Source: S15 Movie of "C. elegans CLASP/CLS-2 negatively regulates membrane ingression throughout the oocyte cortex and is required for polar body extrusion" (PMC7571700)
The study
The authors film live C. elegans oocytes during meiosis I, in controls and in oocytes lacking one of three proteins needed for normal meiotic spindle assembly, to examine how the spindle relates to the contractile ring and polar body extrusion.

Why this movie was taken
It shows one oocyte after feeding RNAi against klp-18 (kinesin-12), filmed ex utero. Green is NMY-2::GFP, non-muscle myosin II; magenta is mCherry::H2B, histone marking chromosomes. Left panel: both channels overlaid (overlap looks white); right panel: apparently the green channel alone (panels are unlabelled). Each frame is a spinning disk confocal z-stack (1 µm spacing), projected in three dimensions and rotated to look down on the region where a contractile ring would be expected. Stacks were taken every 10 s; the movie has 27 frames. No clock or scale bar is seen in the frames checked.

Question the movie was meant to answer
How is non-muscle myosin distributed relative to the chromosomes over time in a klp-18(RNAi) oocyte during meiosis I?

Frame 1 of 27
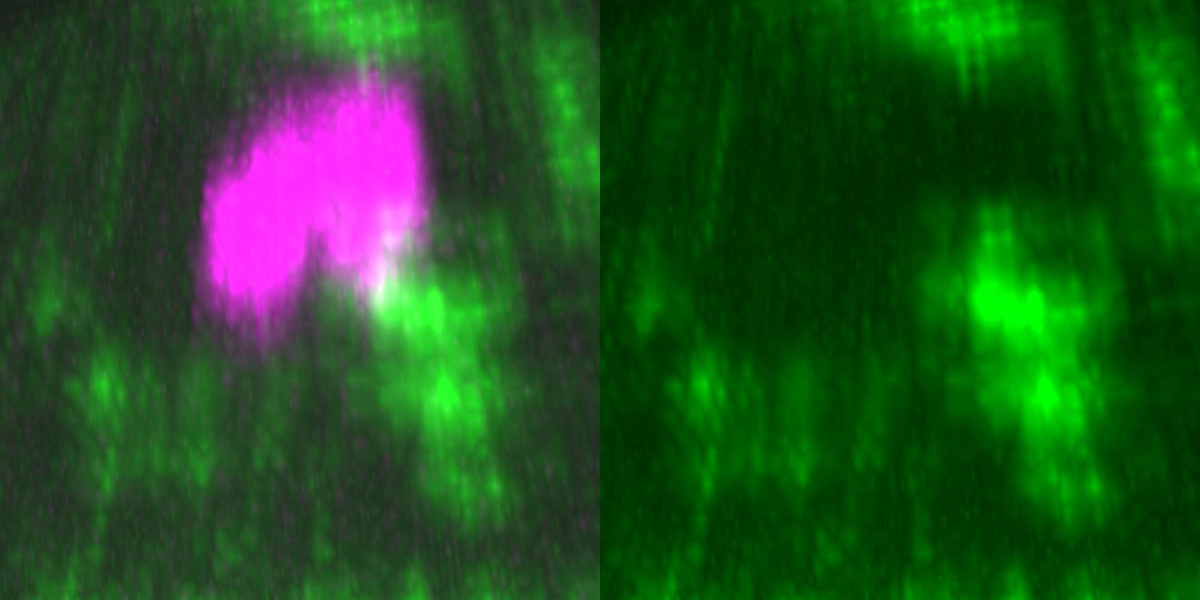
The oocyte is dividing its chromosomes in meiosis I while preparing to discard half of them in a tiny polar body. Normally a centrosome-free bipolar spindle sits end-on beneath the cortex, and non-muscle myosin II (NMY-2) with actin assembles a ring in the overlying cortex. The ring moves inward and closes around the spindle between the separating chromosome sets. KLP-18 helps sort microtubules into two poles; its loss is known to leave a monopolar spindle (PMC4481507), so there is no normal midzone between two sets. The experiment asks whether myosin can still organise around the chromosomes without that bipolar landmark.

At this point the cortex is contractile but has no recognisable ring. NMY-2 is gathered in uneven patches: the strongest touches one edge of the chromosomes and trails away from them, a second already lies beyond their far end, and weaker foci are scattered farther out. Most of the cortex over the chromosomes is poor in myosin. The histone-marked chromosomes form one notched, lobed mass rather than two sets, which fits a failure of bipolar segregation, though an early stage before anaphase would look similar. Where both markers overlap, the projection cannot show whether myosin actually contacts chromatin. The patches may be general cortical contractility, or precursors of a ring.

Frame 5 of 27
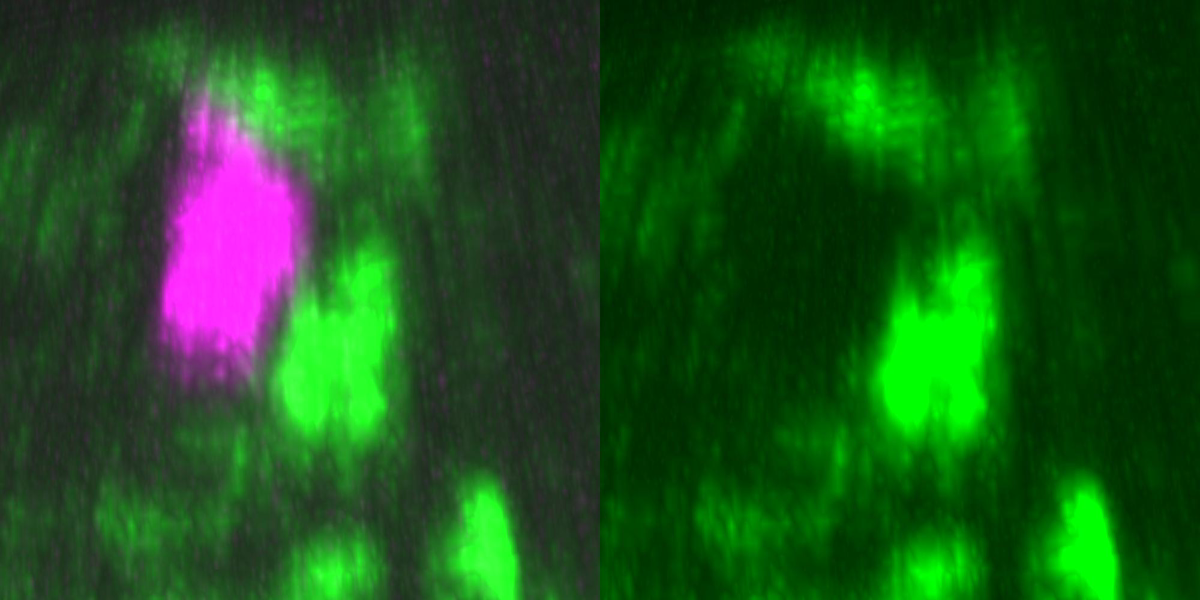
Over these 40 s, cortical contractility rises and concentrates into discrete clusters instead of spreading evenly around the chromosomes. The loose NMY-2 trail beside the chromosomes gathers into a compact, much brighter mass, passing through a notched, partly open shape, and separate foci brighten farther away late in the interval. This probably reflects RhoA-driven recruitment of myosin plus its own contraction pulling filaments together. The foci away from the chromosomes suggest that activation is not confined to the spindle site.

The myosin patch beyond the chromosomes' far end brightens and comes closer to them as a band, so myosin borders part of the poor zone that holds them, but the circuit is open. This could be an incomplete ring or just neighbouring patches.

The histone mass loses its notch and narrows by about a third in area without splitting, through compaction or tilting. Chromosomes and nearby myosin shift together, suggesting oocyte or cortical drift. Their overlap shrinks to a faint fringe, but the projection cannot tell whether a physical contact was lost.

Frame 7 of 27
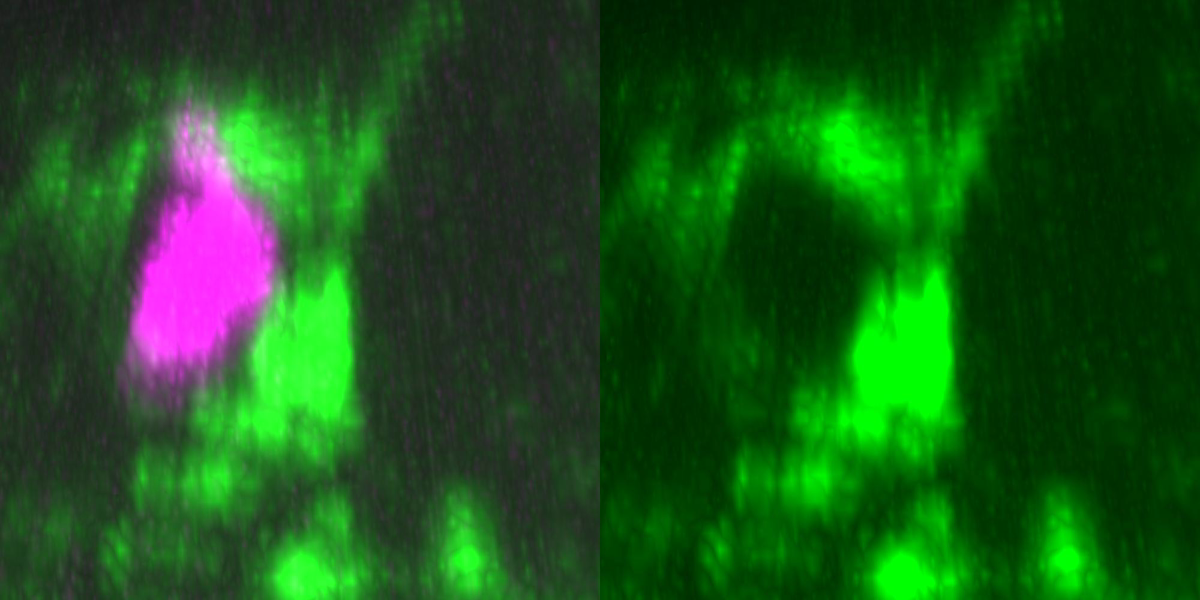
The actomyosin cortex is linking its separate clusters into a more connected, but still lopsided and open, border around the chromosomes. In these 20 s the NMY-2 band at the far end of the chromosomes extends around that end and nearly meets the dense mass beside them. That mass fills its notch and gains a trail of weaker patches reaching past the chromosomes' near end. The side opposite the mass stays mostly weak, so myosin outlines the poor zone without closing it. New recruitment and contractile flow probably both contribute.

A thin myosin strand now runs outward from where the band and mass approach each other. It could be a cable under tension or a membrane fold seen edge-on. One distant focus shrinks by about a third in the last 10 s while its neighbour holds or grows, so clusters outside the border wax and wane independently of one another.

The chromosomes remain one mass, tilting slightly and drifting with the neighbouring myosin. The border therefore takes shape without visible chromosome separation, which favours an incomplete ring over chance patches but doesn't prove it.

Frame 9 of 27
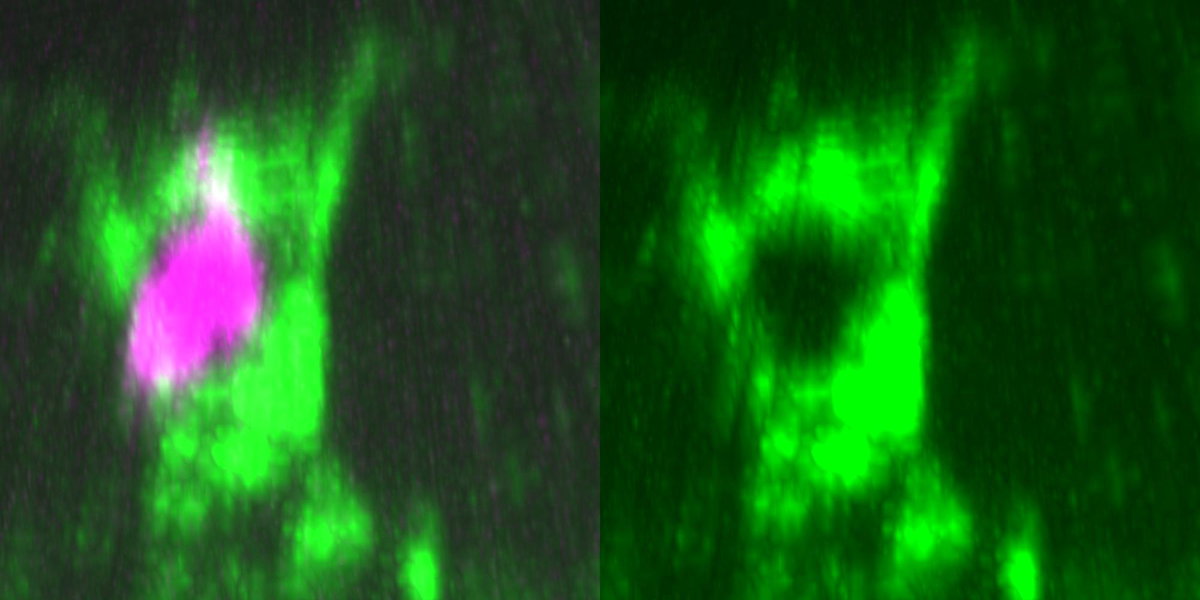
The actomyosin cortex has now nearly closed its border, so without KLP-18 and while the chromosomes remain one mass, the oocyte can still build a ring-like myosin structure around them. NMY-2 first thickens along the band at the chromosomes' far end. It then concentrates in a cluster on the previously weak side, from which a faint line runs toward the trail at the near end. The border is continuous but very uneven, with most myosin still in the dense mass.

The myosin-poor opening shrinks and rounds up over these 20 s, probably through inward contraction plus new recruitment at its rim. Both ends of the chromosome mass now overlap the border, as expected if the opening narrows above chromosomes lying at another depth, though the projection cannot establish depth.

The outward strand brightens and joins the dense mass. This fits a cable linking the ring to the surrounding cortex, but a membrane fold remains possible. Distant foci persist, so contractility is not confined to the ring.

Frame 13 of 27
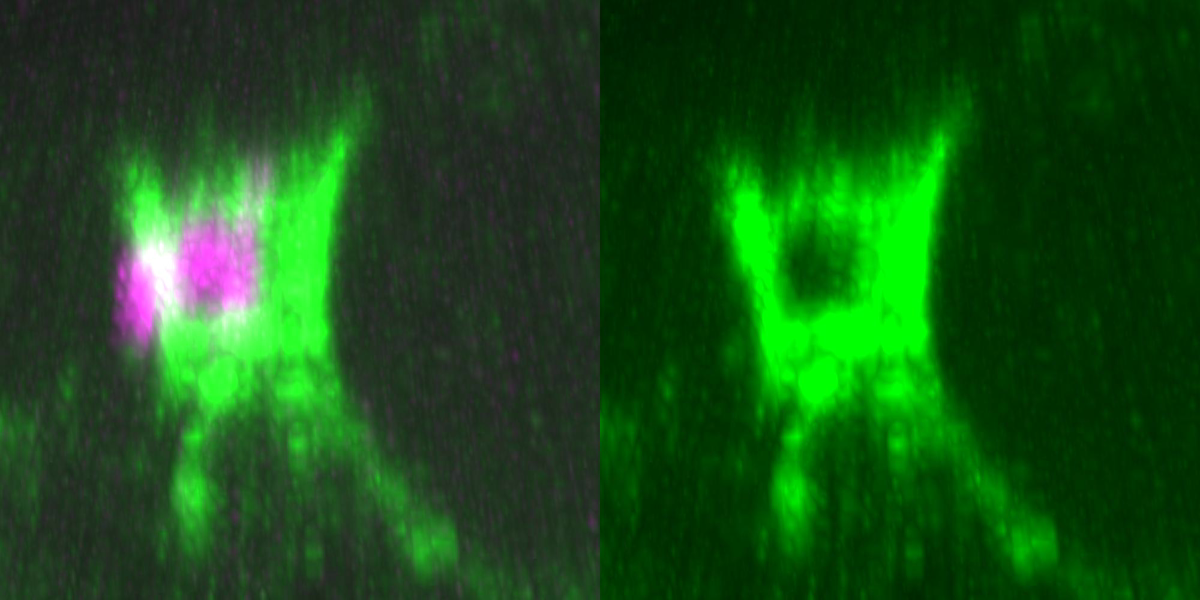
The oocyte has closed its myosin border into a complete ring, which is now constricting even though KLP-18 is depleted. NMY-2 first fills the gap at the chromosomes' near end and thickens the previously weak side, and the opening then loses about two-thirds of its area over the last 30 s. The rim stays uneven, and the far-end band weakens by the end, so myosin is being redistributed or lost there as well as gathered.

Patches beyond the near end draw closer to the ring, and strands now radiate from its corners. This fits cortical flow and tension pulling on neighbouring cortex, although folds around a furrow could look similar.

The histone signal lies partly inside the opening and partly outside the rim, and it runs unbroken beneath the myosin band between, so the ring is closing over one chromosome mass rather than between two separate sets. A narrow histone extension also crosses the far-end band. The whole histone signal falls by about 30%; because it has its own channel, covering by myosin would not explain this, so the mass is probably turning, compacting or moving deeper. Whether the ring encloses, misses or presses on the chromosomes remains unresolved.

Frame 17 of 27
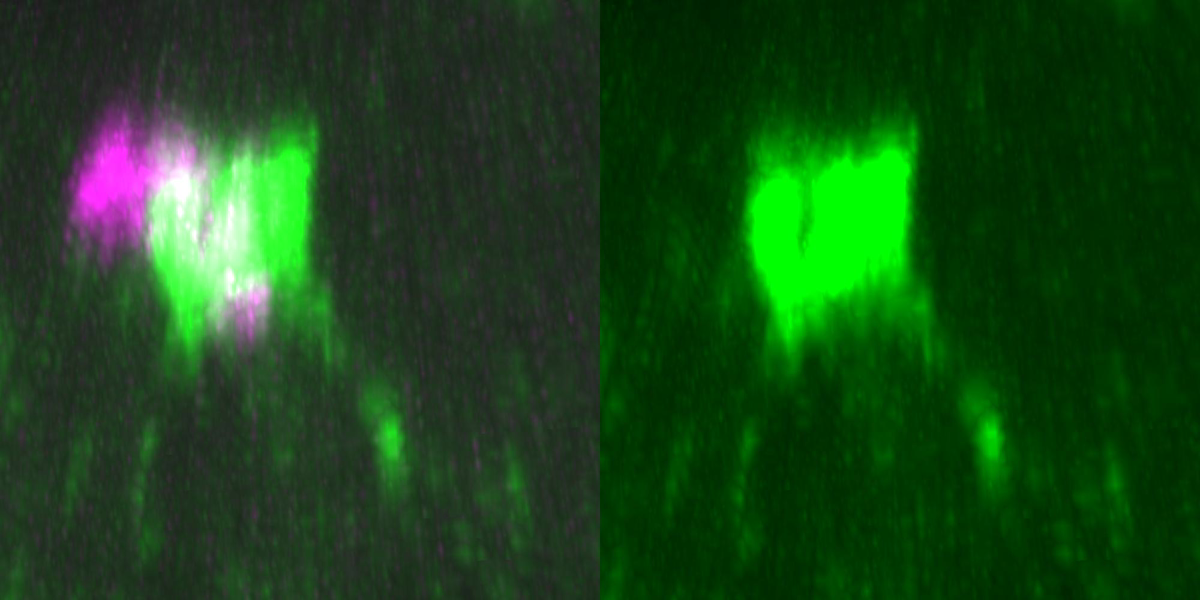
The contractile ring has nearly finished closing despite KLP-18 depletion: its opening shrinks from a broad hole to an oval, then to a narrow slit within 40 s. NMY-2 packs into a compact block as the outer edges draw inward too, which fits filament sliding that gathers cortex into the ring. Closure is lopsided, with the slit off-centre and a broad myosin mass on one side, probably inherited from the uneven assembly. The radiating strands shorten, fade or separate into isolated streaks, so myosin there has been drawn in or disassembled.

The chromosomes don't stay centred in the ring, and they become unequally distributed across it. Most chromatin gathers outside one flank of the ring and shifts away from it, most abruptly in the last 10 s. A narrower histone arm still runs from this bulk beneath the closing slit and ends in a small patch that emerges past the ring's near end. Chromatin is probably being squeezed or stretched as the ring closes on it, although tilting could contribute. The arm could pass through the ring or lie under it, so closure alone doesn't show successful extrusion.

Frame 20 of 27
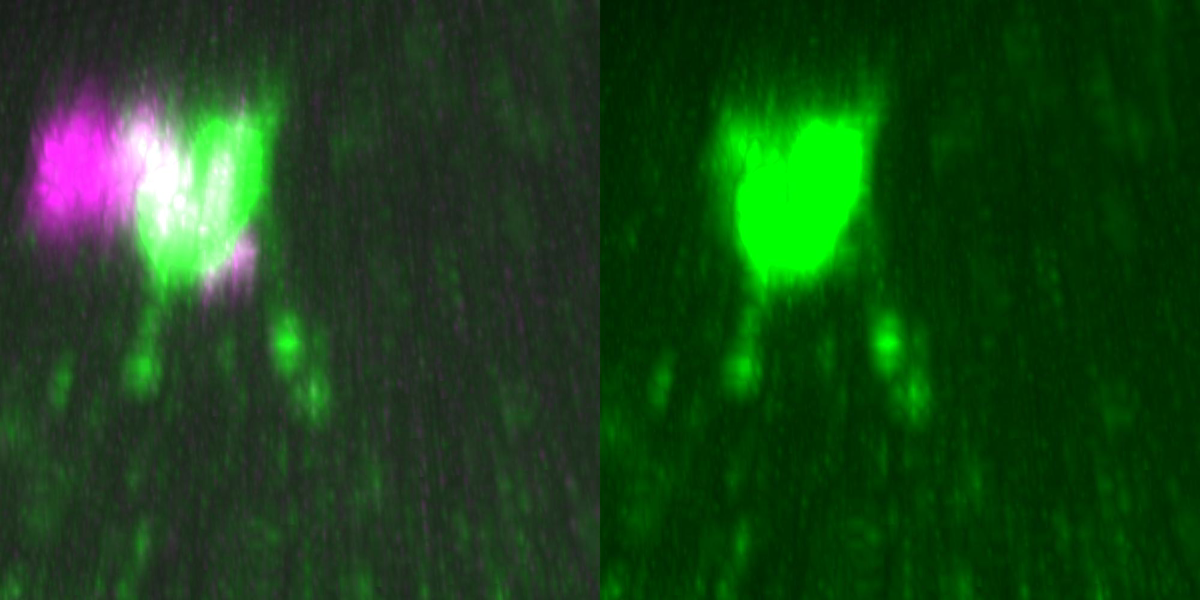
The contractile ring has lost its visible opening: the slit disappears within the first 10 s, and NMY-2 then packs into a narrower, tapering mass with a notch on one side. Actomyosin therefore contracts to apparent closure despite KLP-18 depletion, although bright, overlapping myosin could hide a small remaining channel.

The chromosomes still lie on both sides of this block, very unequally. The histone bulk outside the ring broadens, while a thinner arm continues across the block to the small patch near the ring's other end. No clean split into two sets is visible. The arm may be chromatin caught in the closed ring, or it may lie beneath or around it; the projection cannot separate these.

Contractility also continues in the nearby cortex. One focus flares within 10 s, stretches toward the ring, then becomes two weaker foci, the nearer one closer to the ring; another forms on a strand joining the mass. This fits brief myosin recruitment along cortex pulled toward the ring, though folds remain possible.

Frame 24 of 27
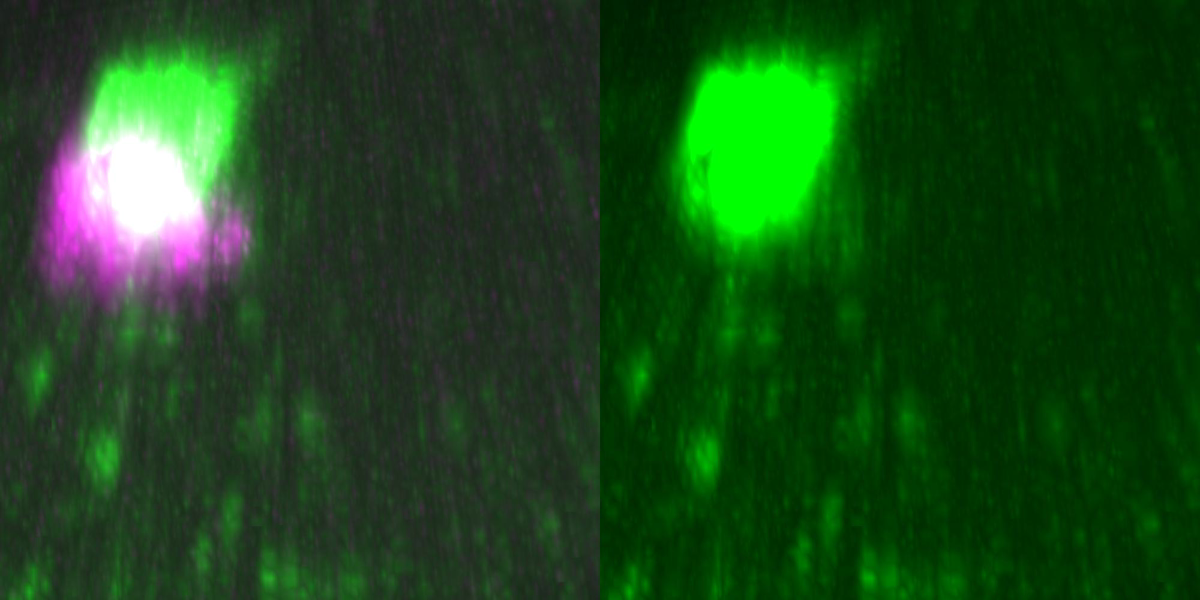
The actomyosin hasn't settled into a stable, tight plug: after its apparent closure, the NMY-2 mass spreads again toward the bulk of the chromosomes. A side lobe first separates from the main block by a narrow cleft. Myosin then bridges the far end into an arch, and the cleft mostly fills in the last 10 s as the bright mass grows by about a quarter. New recruitment and cortical flow probably build this arch, but partial ring relaxation or tilting could also widen it.

The chromosome bulk moves toward the small patch at the ring's near end. The patch broadens and dims, and by the end it is only a bump on the bulk, while the bulk's overlap with myosin becomes compact and intense. A weaker histone arm still extends from the bulk across the myosin mass. This favours connected chromatin lying unequally across the ring over two cleanly segregated sets, and still doesn't show extrusion. Turning of the whole site could also bring bulk and patch together.

The myosin strands at the near end stretch, fragment and briefly re-form, so nearby cortex is still contractile.

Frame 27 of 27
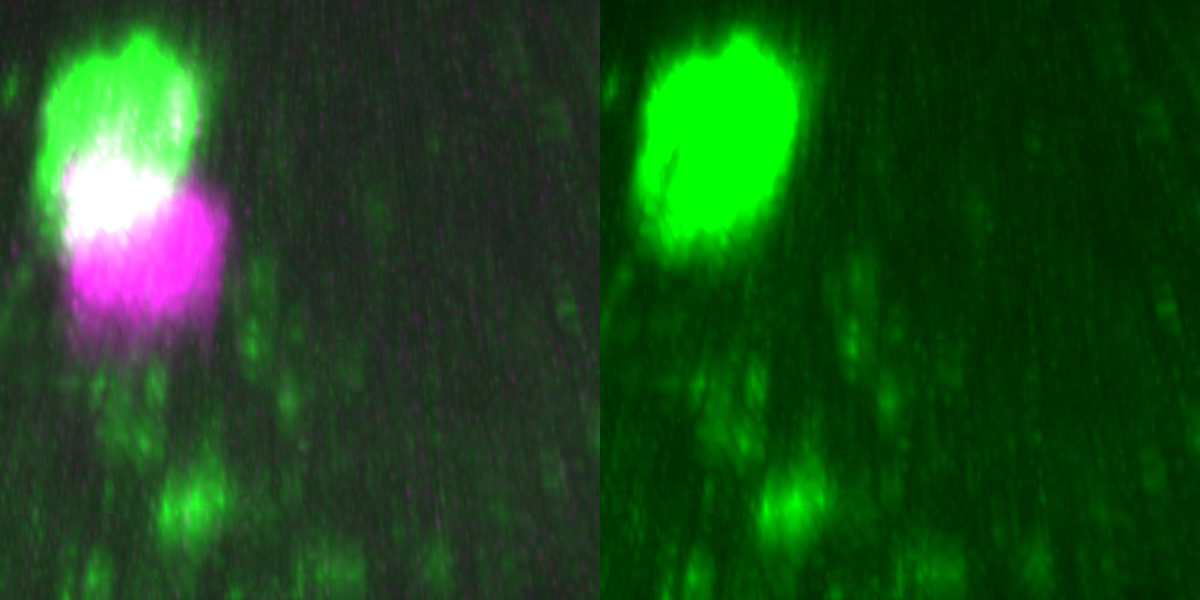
The actomyosin now holds as a broad, dense cap instead of reopening into a ring. Over these 30 s the NMY-2 mass rounds and lengthens slightly, and only a narrow cleft remains along one side. The recent spreading has therefore slowed, probably because recruitment and contraction are nearly balanced, although the saturated signal could hide turnover or a small channel.

Most of the chromatin is displaced together rather than divided into two comparable sets. The histone bulk leaves the flank of the myosin mass, gathers at its near end within 20 s, then shifts toward the opposite flank as a compact block still partly overlapping myosin. The small near-end patch is no longer distinct. A thin histone arm still reaches from the block across the myosin cap, so a minor part of the chromatin may be caught in or beyond the closed ring. The bulk is probably pushed or turned beside the cap, but rotation of the whole site could look similar.

The near-end myosin strand fades, while a new focus brightens farther out, so the cortex remains contractile. With KLP-18 depleted, this oocyte assembles and constricts a ring, but it doesn't leave two clear chromosome sets. The movie stops without showing whether any chromatin was extruded.

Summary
Oocytes discard chromosomes by assembling an actomyosin ring in the cortex above the spindle and constricting it between the separating sets. KLP-18 loss is known to leave a monopolar spindle whose chromosomes move back toward the single pole in anaphase, and extrusion then usually fails (PMC4481507). This oocyte probably lacked a normal midzone, though its microtubules are unlabelled. NMY-2 still organised near the chromosomes. At 0 s it formed loose patches beside and beyond one histone mass. By 40–60 s these had concentrated into a dense, one-sided mass plus a band at the chromosomes' far end. The border was nearly closed by 80 s and complete, though uneven, by about 100 s. Sliding filaments and cortical flow probably then narrowed it to a slit at 160 s, and no opening remained visible by 170 s. A cleft reappeared at about 200 s and mostly filled by 230 s, and a broad myosin cap persisted to 260 s. The chromosomes never split into two comparable sets. As the ring closed, most chromatin gathered on one side, still joined to a thin arm crossing the myosin, and the bulk ended beside the cap.

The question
The movie answers this partly. NMY-2 begins as patches beside the chromosomes (frame 1), becomes a lopsided, open border around a myosin-poor zone containing them (frame 7), and closes into a ring with one unbroken histone mass both inside the opening and beyond its rim (frame 13). It then collapses into a compact mass crossed by a thin histone arm (frame 20) and ends as a cap with most chromatin at one end (frame 27). In the study's two control NMY-2 movies, by contrast, two similar-sized chromosome sets come to flank the myosin. Depth is not clear here: the projection cannot show whether chromatin passed through, lay beneath or was pushed aside by the ring, or whether a polar body formed. This is one oocyte; a second klp-18(RNAi) oocyte in the study also gathers myosin around chromosomes that form no two such sets.

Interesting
1. Ring assembly is lopsided, starting from one dense cluster. Cortical RhoA activation may be biased by an off-centre or tilted spindle. The asymmetry is clear, its cause a guess, and one control ring also starts heavier on one side, so KLP-18 loss need not be responsible. Test: image tubulin and a RhoA biosensor together, comparing spindle position with the first cluster in controls and klp-18(RNAi).

2. Myosin strands radiate from the ring, and foci near them flare, fragment or move closer during constriction. They may be tensed cables feeding cortex into the ring, but membrane folds could look alike. Control rings have such strands too, so they are probably part of normal ring formation. Confidence is moderate that they are linked to the ring, low that they bear tension. Test: add a membrane marker, track cortical flow and cut strands by laser.

3. Myosin spreads again after apparent closure: its bright area grows by about two-thirds in the last 50 s, whereas in both controls it ends below a third of its peak. Chromatin caught across the ring may obstruct it and delay its disassembly. In the study's two klp-18(RNAi) membrane movies, chromatin is drawn out along the furrow into two groups, so partial passage is plausible here. Tilting, zoom and saturation limit the comparison, so confidence is low. Test: film longer with unsaturated, side-on imaging, measure NMY-2 turnover by FRAP, and score whether chromatin is extruded.

